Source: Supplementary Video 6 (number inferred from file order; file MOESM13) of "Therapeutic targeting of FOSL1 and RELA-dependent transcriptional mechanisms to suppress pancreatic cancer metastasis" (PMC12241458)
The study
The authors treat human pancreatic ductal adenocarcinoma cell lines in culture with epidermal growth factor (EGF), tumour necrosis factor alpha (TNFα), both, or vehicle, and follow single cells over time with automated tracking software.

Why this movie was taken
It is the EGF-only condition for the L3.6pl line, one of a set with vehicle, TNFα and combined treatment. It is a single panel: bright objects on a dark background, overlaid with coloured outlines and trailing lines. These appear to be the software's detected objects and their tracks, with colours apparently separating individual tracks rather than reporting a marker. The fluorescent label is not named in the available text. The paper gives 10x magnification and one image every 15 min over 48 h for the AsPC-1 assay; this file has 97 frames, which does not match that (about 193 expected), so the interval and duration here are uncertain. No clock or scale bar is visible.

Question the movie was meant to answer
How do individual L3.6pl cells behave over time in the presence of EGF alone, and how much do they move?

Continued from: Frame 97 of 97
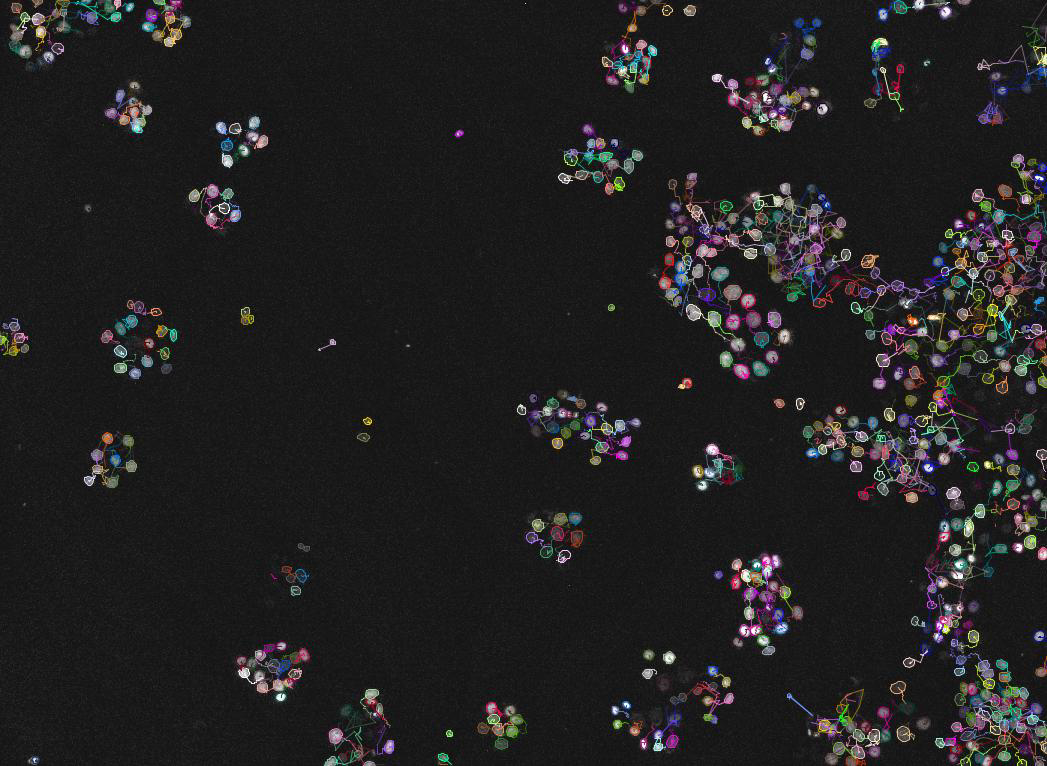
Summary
L3.6pl cells under EGF mostly build cohesive clones by repeated division. EGF normally drives proliferation and migration through EGFR, RAS-ERK and PI3K-AKT, but these pathways are not visible here, and mutant KRAS or serum could sustain the same growth. The cells begin as singles, pairs and small groups, about 80 detected nuclei (frame 1). Many have divided by frame 25, and further rounds continue to frame 97, when about 500 nuclei are detected. One bright clone goes from two to four by frame 13, to eight by frame 49, and to about sixteen by frame 82. Daughters stay close and jostle, probably held by cell contacts, then spread outward. On the dense side, growth and outward crawling link groups by frames 37–73 into a branching chain that persists to the end. On the sparse side, clones stay separate. Long-distance travel is rare, and its best example stops by about frame 69. Real times are uncertain because the frame interval is not confirmed.

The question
The movie answers this partly. Most cells move locally: their tracks are short and tangled around their own clone, and sparse clones remain near their starting sites (compare frames 1, 61 and 97). Spreading is mainly collective, and bridges between dense groups last (frames 73–97). A few bodies cross wide gaps (frames 25 and 61), but they share similar headings, stop dividing or moving once they settle, and resemble long tracks in the vehicle movie, so drift of loosely attached cells is a serious alternative to crawling.

Set beside the vehicle movie, EGF's effect looks modest. Detected nuclei double about 2.7 times here and about 2.4 times in vehicle, and both dishes form cohesive clones. Local movement differs more: nuclei make large frame-to-frame shifts (about half a nuclear diameter or more) in roughly 10–19% of steps here against 5–7% in vehicle, and about 18–34% with EGF plus TNFα, whose field is denser. EGF therefore probably raises local jostling without dispersing the clones, but this is one field per condition, and the drawn tracks, crowding and identity swaps affect the numbers. Without a scale bar or confirmed interval I cannot give speeds. No clear cell death was identified.

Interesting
1. Clonal division timing. Members of a clone often divide within a few frames of each other, with about 33 frames between rounds in the bright clone (frames 8, 42 and 76). Sisters may inherit cell-cycle timing. I am fairly sure of the synchrony, less so of the cause. Lineage tracking with a FUCCI reporter, comparing sisters with unrelated neighbours, would test it. A 15-min interval would make this cycle only about 8 h, implausibly short; 30 min gives about 16 h and makes the 97 frames span the stated 48 h.

2. A late, abnormal divider. One isolated cell stays single and nearly still from frame 1, condenses at frame 88, stays condensed for about four frames and resolves into three bodies by frame 92, while other clones divide repeatedly. Cancer cells do sometimes divide three ways [PMC2289843]; extra centrosomes or a doubled genome could explain both the delay and the third body. I am fairly sure of three bodies, less sure that all are viable nuclei. Centrin and chromatin imaging, with a DNA-content measurement, would test it.

3. Rotation of a small clone. About four nuclei on the sparse side circle in one sense, close to half a turn in frames 73–78, without the clone travelling, and the turning fades as they divide. The nuclei can be followed frame by frame, but this is one example. E-cadherin blockade or Rac inhibition, with membrane imaging, would test whether contacts and protrusion drive it.

